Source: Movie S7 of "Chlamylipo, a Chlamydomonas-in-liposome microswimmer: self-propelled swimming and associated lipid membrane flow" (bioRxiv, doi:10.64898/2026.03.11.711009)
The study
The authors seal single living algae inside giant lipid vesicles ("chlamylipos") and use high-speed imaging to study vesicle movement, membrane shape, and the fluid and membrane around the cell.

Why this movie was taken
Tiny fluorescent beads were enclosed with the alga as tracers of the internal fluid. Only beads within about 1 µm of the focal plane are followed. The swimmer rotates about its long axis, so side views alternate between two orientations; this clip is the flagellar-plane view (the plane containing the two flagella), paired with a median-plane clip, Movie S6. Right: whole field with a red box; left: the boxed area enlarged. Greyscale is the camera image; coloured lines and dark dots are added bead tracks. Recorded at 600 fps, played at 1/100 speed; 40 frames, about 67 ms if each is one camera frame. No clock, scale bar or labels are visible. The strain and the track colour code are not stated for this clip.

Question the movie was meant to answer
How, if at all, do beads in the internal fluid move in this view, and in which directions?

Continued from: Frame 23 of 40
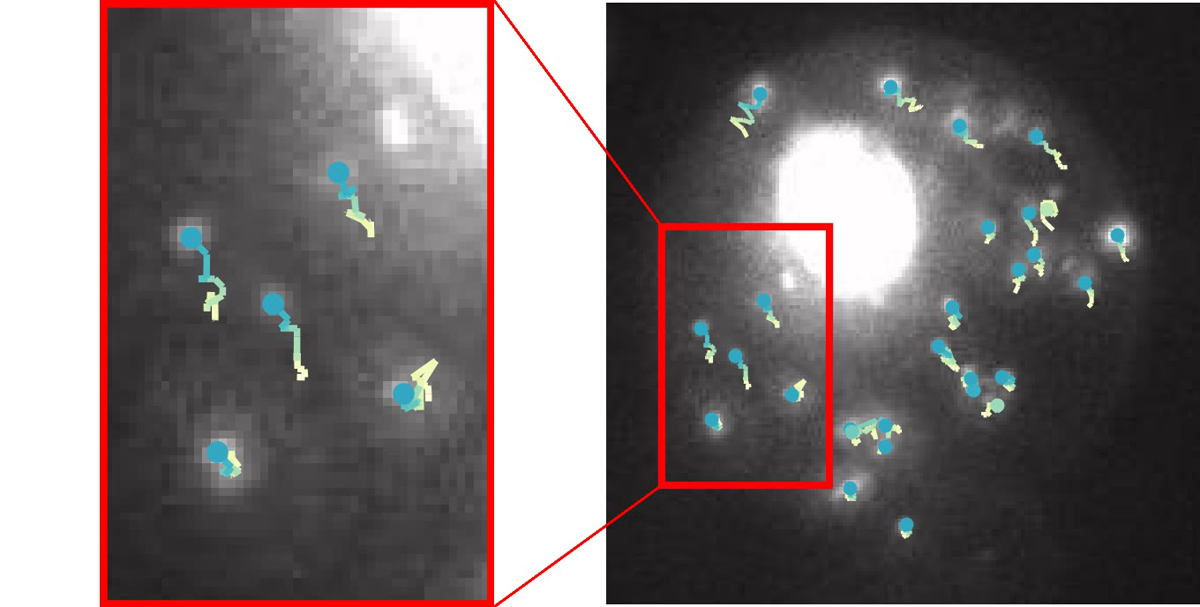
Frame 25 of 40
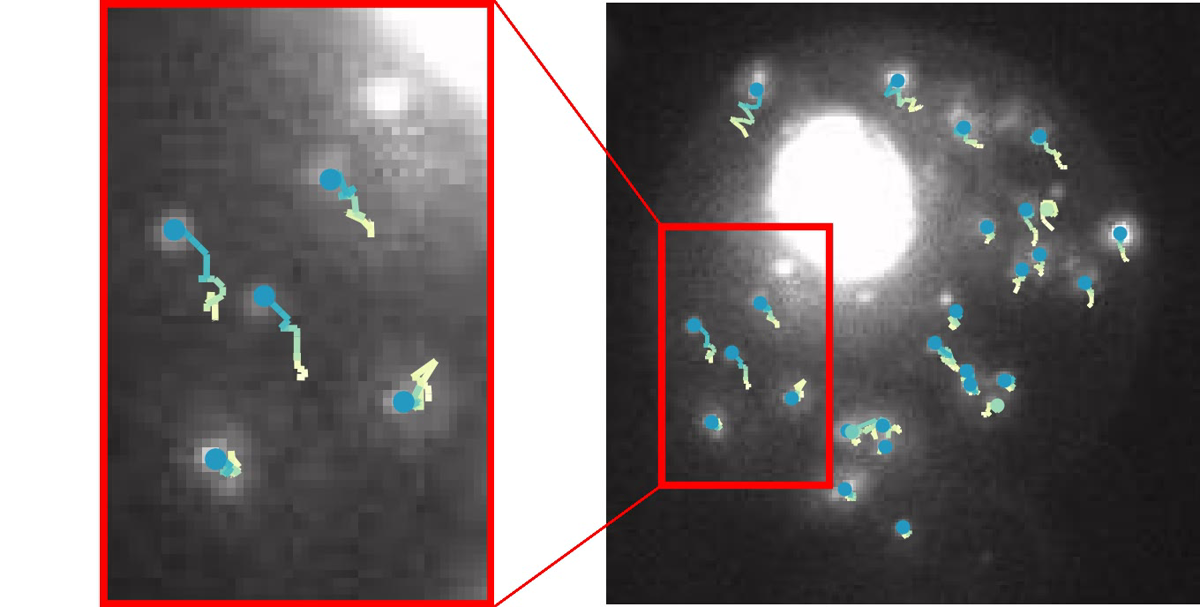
The alga completes its third forward push: its body moves about a twelfth of its length toward the near membrane, then nearly stops, eight frames after the second push ended. Nearby fluid stops almost with it, as expected when viscosity dominates. The bright flank bead follows the body, then halts. A glow at the wider-space edge lags and separates as another bead, while a neighbour slides toward the wake, leaving its marker behind as at frame 17. Beads between body and membrane are pushed outward and apart.

In the enlargement, as the body halts, the bead nearest the cell turns outward and slightly toward the wider space; the lower two edge that way, while the outer and middle beads go outward and still toward the near membrane. This repeats part of frame 17's pattern, so a weak, partial reversed loop may be real despite my doubt at frame 23, though the steps are close to the tracking limit. Zigzag trails near the membrane and longer flank trails now show beat-by-beat motion plus net displacement, though vesicle drift could contribute.

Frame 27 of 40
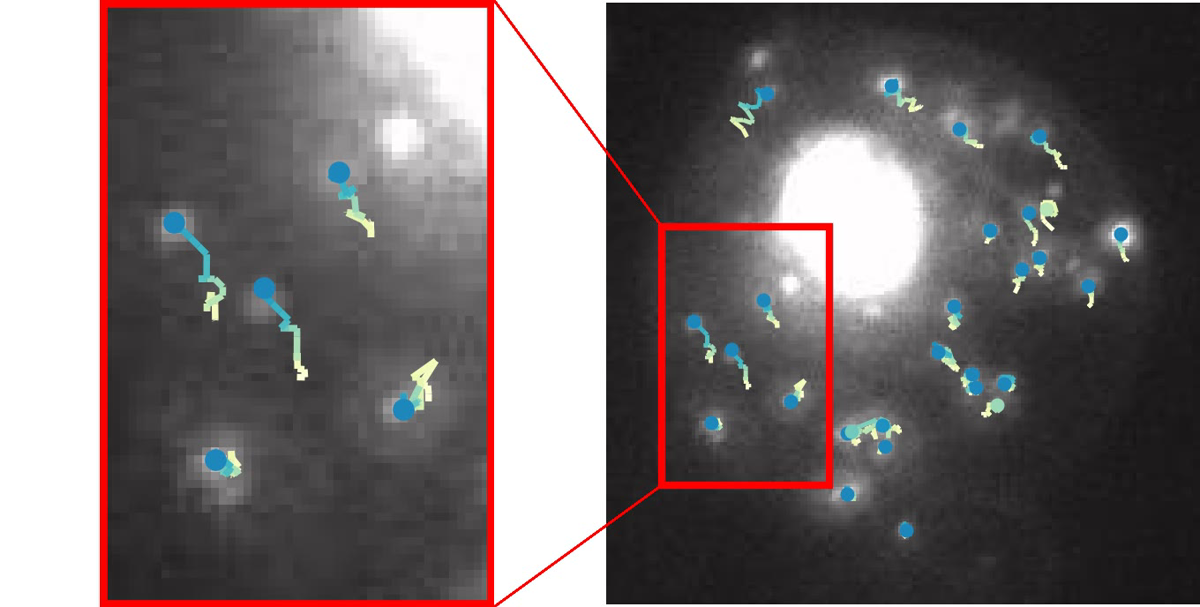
The alga starts its fourth slip, about eight frames after the third began, so the cycle keeps its rhythm. Its body moves back roughly a sixteenth of its length in the first frame step and slightly more in the second. Most marked beads barely respond in the first step and move mainly in the second, when the bright flank bead keeps nearly the body's full speed.

Beads just beyond the wider-space end are pushed out, and one near the membrane slides inward toward the vacated space. Another near the membrane again moves outward, against the body, much as the glow did at frame 19; its marker jumps the other way and is unreliable. Since a body slipping away would alone draw fluid inward there, the repeat strengthens the case for an unseen flagellum reaching forward at that end, which fits a recovery stroke with the near membrane at the front.

Frame 19's parting on both flanks repeats only in part: beads opposite the enlargement edge outward, but in the enlargement the nearest bead steps toward the cell, the outer ones hardly move, and one edges forward.

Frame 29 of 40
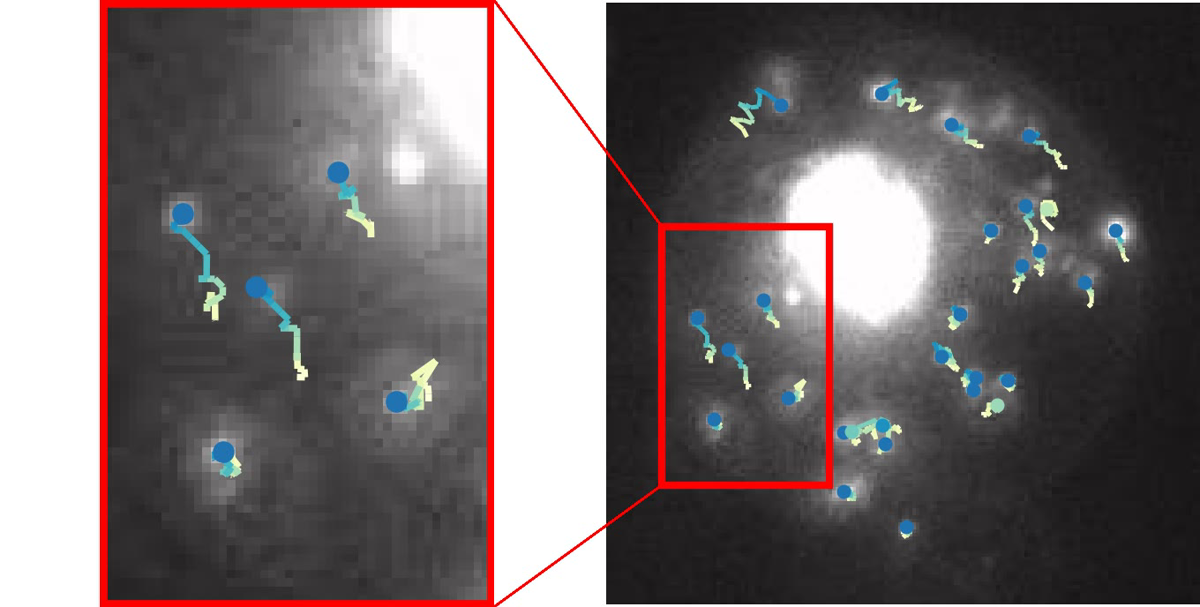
The alga's fourth slip peaks and almost stops: its body moves back about a tenth of its length in one frame step, then only about a fortieth. This is again eight frames after the matching phase. The bright flank bead moves at about two-thirds of the body's speed and then halts with it, so nearby fluid also stops quickly.

The return loop re-forms around the cell. Beads by the wider-space end move forward and outward, then stall, while several near the membrane slide inward. As the body brakes, three outer or lower beads in the enlargement step toward the near membrane and the nearest stays put, repeating the late counterflow. Distant beads shift slightly the same way, so vesicle motion may contribute.

A glow near the membrane again turns inward and outruns the braking body, completing frame 21's out-then-in sequence. This strengthens the case for an unseen flagellum there, reaching out as the body slips and sweeping back as it brakes. The flank flow toward that membrane needs another explanation, because a power stroke from the front should push fluid rearward.

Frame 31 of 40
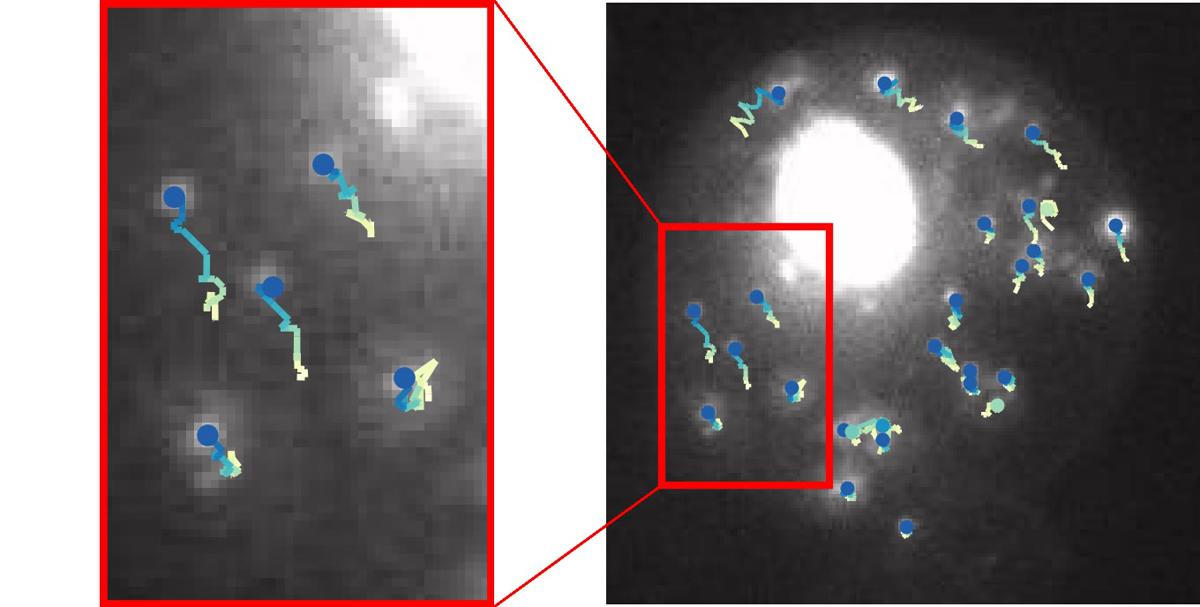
The alga begins its fourth push toward the near membrane, again eight frames after the previous one began, so its motor rhythm persists. Its body moves about a tenth of its length, then about an eighth, with viscous drag pulling close fluid along. The bright flank bead lags at about seven-tenths of the body's speed, while a glow at the wider-space edge follows more slowly and separates as a bead, as at frame 25. Other beads behind that end slide into the wake, and several between body and membrane are pushed outward.

In the enlargement, the outer and lower beads step toward the near membrane, and the nearest slips outward before following, much as at frame 23. The middle marker's step toward the cell mostly returns it to its bead. The flank therefore keeps drifting one way as the body reverses. Because the farthest bead hardly moves, whole-vesicle motion alone is a less likely explanation here than I allowed at frame 23, though vesicle rotation or out-of-plane flow could contribute.

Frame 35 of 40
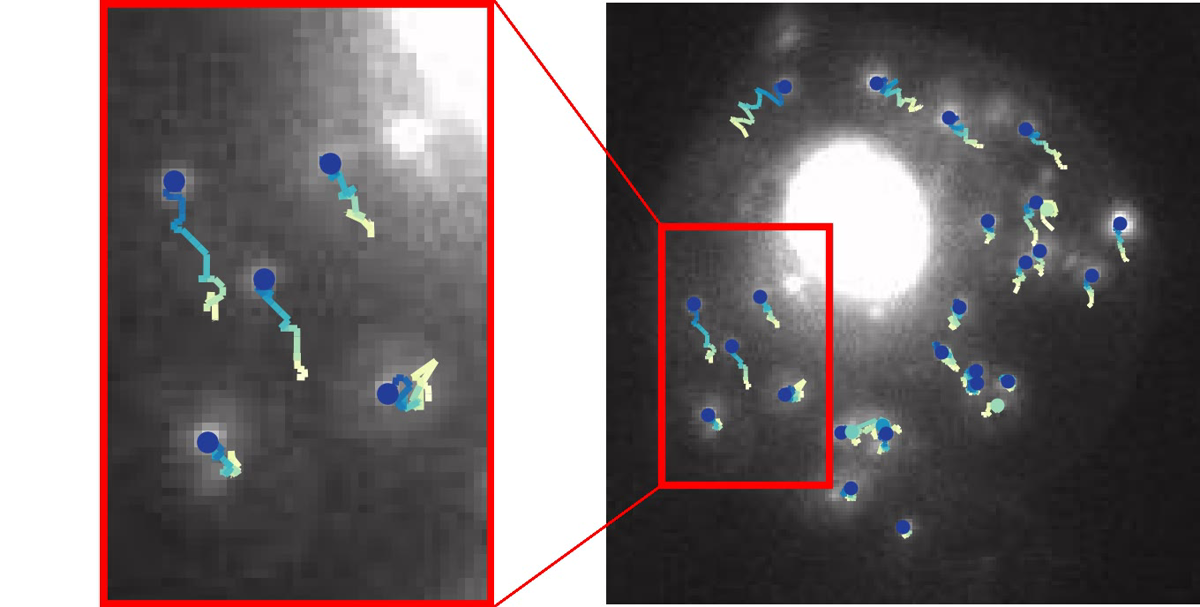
The alga ends its fourth push and starts a fifth slip into the wider space, again about eight frames after the last, so its beat rhythm persists. Its body moves a last twentieth of its length toward the near membrane, turns at once, then slips back by growing steps of roughly a thirtieth, a sixteenth and an eleventh. The bright flank bead turns with it and reaches about seven-tenths of its speed, showing fluid closely coupled to the cell.

As the slip builds, beads beyond the wider-space end move out with it while two near the membrane slide sideways toward the vacated space, re-forming both ends of the return loop. In the enlargement, the two beads nearest the wider space edge that way, the upper ones nearly stop, and the outermost creeps toward the near membrane.

The glow near the membrane shoots outward against the body for the third time, leaving its marker behind, and reaches the vesicle's visible edge. This strengthens the case for an unseen flagellum there, which might also push the membrane locally, as in another chlamylipo at this phase, though no bulge is resolved. That end is probably the front and this the recovery slip.

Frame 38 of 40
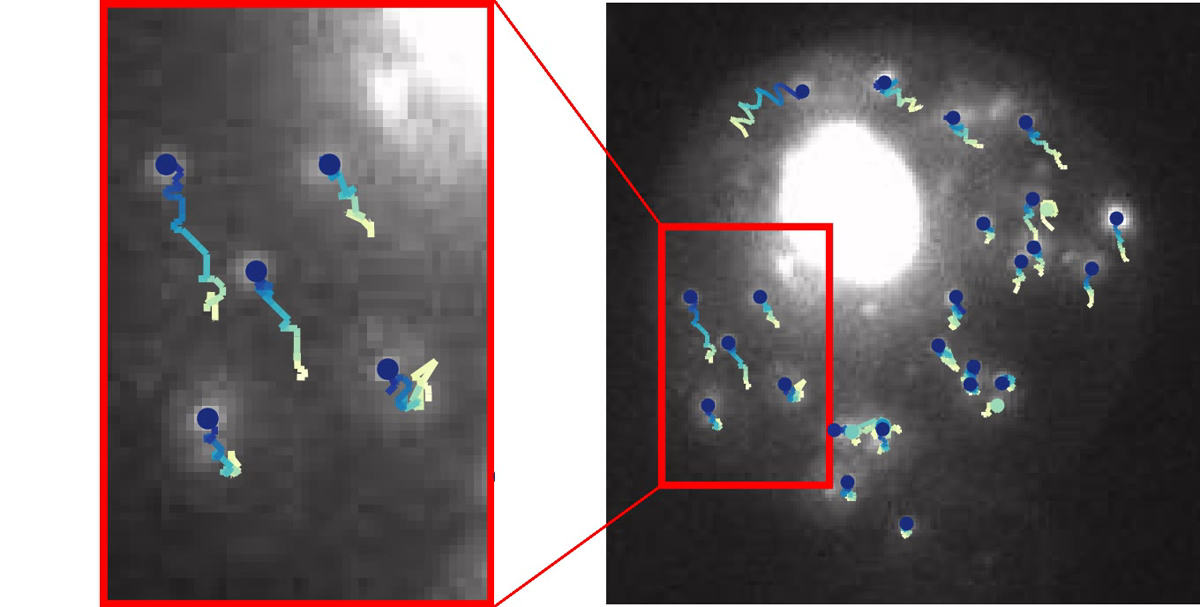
The alga ends its fifth slip and starts its fifth push toward the near membrane, about seven frames after the fourth began, which keeps the beat near 75–85 per second. Its body still slips about a sixteenth of its length, then moves forward by a similar amount and next by about a ninth. Viscous coupling again pulls close fluid along: the bright flank bead follows at roughly three-fifths of the body's speed, then more closely, while the bead at the wider-space end follows more slowly and separates.

In the enlargement, the outermost and lower beads start toward the near membrane before the body turns and mostly continue as it pushes forward. The nearest edges toward the cell and back.

Across cycles, tracks on both flanks lead toward the near membrane, and those beyond it converge on the cell's axis, while the farthest bead has barely moved. This favours net transport over simple vesicle drift. Fluid must return elsewhere, perhaps outside this plane. The jumping marker near the membrane loses its glow, so its last steps cannot test for a flagellum there.

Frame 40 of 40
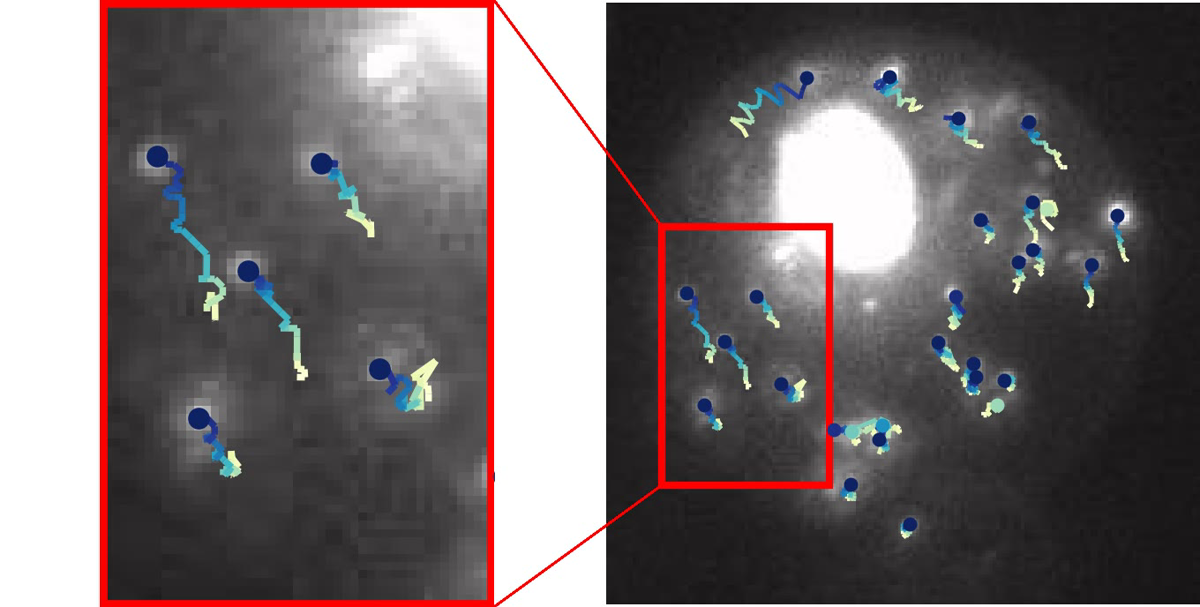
The alga nearly completes its fifth forward push, about seven frames after the fourth ended, so its beat rhythm lasts to the end. Its body moves roughly a tenth of its length, then almost stops, slightly closer to the near membrane than at any earlier turn. Viscous coupling weakens with position around the cell: the bright flank bead covers most of the body's step and the bead at the wider-space end well under half, and both then halt. The two beads between body and membrane are pushed outward.

In the enlargement all five beads barely move at first, then shift outward together by about one camera pixel as the body brakes, with the outermost also stepping toward the near membrane. This recalls frames 17 and 25, but without motion toward the wider space it weakens the reversed loop again. The farthest beads hardly move.

Overall, beads show to-and-fro motion with each beat plus net transport along the flanks toward the near membrane, converging there, by far more than the farthest beads shift. Flagellar pumping probably drives it. The near membrane is probably the front, so this flow runs forward, and how the strokes produce it is unproven.

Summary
A living Chlamydomonas cell, sealed in a lipid vesicle, stirs the surrounding fluid by rhythmic motion, presumably driven by its unseen flagella. Its body slips into the wider space and pushes back toward the nearby membrane about every 7.5–8 frames (roughly 13 ms), or about 78 times per second if each frame is one camera frame. Pushes toward the membrane begin near frames 7, 14, 22, 30 and 37 (about 10, 22, 35, 48 and 60 ms). They are probably the power strokes, and the slips the recovery strokes. The same vesicle, in its one-second recording, travels toward this membrane, and another chlamylipo with visible flagella moves flagella-first with its cell off-centre in the same way. The body's turning points also creep toward that membrane, by about a fiftieth of a body length per beat. Viscosity dominates, so nearby fluid stops and reverses almost with the cell. During slips, beads at the wider-space end are pushed outward, while others fill in on the membrane side. Over 65 ms, beads beside the cell also drift toward the near membrane.

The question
The enclosed beads clearly move, in two ways. They move to and fro with the beat, as the zigzag trails near the membrane show (frames 21, 29 and 40). They also shift net toward the near membrane along both flanks, and those near that membrane converge on the cell's axis. In the enlargement, the outermost bead travels nearly two-fifths of a body length, while the farthest beads move less than a tenth, about what the vesicle's own slow swimming would give, so drift cannot explain it. Short-lived return loops appear during slips (frames 5, 21, 29 and 35), but a reversed loop during pushes was never secure. In this plane alone the circuit does not close. In the median-plane clip recorded just before, beads on the same flank instead drift away from the near membrane, by about a quarter of a body length, so the return may run through that plane. A closed steady circulation is still inferred rather than seen, and some marker jumps are tracking errors.

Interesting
First, the outermost bead in the enlargement travels about twice as far as the one nearest the body (frame 40), and the other flank shows the same order. Net flow may be strongest away from the cell, perhaps where a flagellum sweeps or the membrane itself flows, with the nearly stationary body acting as a brake. I am fairly sure of the difference, less of its cause. Denser beads tracked at several depths, with flagella visible, would test it.

Second, a glow near the membrane repeatedly moves outward against the early slip (frames 19, 27 and 35), then twice turns inward and outruns the braking body (frames 21 and 29). In the chlamylipo with visible flagella, they stretch to the front membrane at just this phase, when the body is farthest back, then sweep aside as it jumps forward. So a flagellum probably drives the glow. The puzzle is the net flank drift, which runs toward the front although a power stroke should push fluid rearward. Labelled flagella or a visible eyespot could confirm the front.

Third, the rhythm exceeds the usual 50–60 beats per second. Enclosure alone is a poor explanation: the other chlamylipo beats at about 52 per second, and free cells squeezed between plates keep about 52 (PMC8758135). A faster beat mode is possible: a flagellum beating in its attenuated mode runs about 30% faster, and one lone trans flagellum beat at 80.5 per second (PMC3973360). Strain, temperature or the loss of one flagellum could also contribute. The rhythm is secure, its cause unknown; seeing both flagella would separate these.

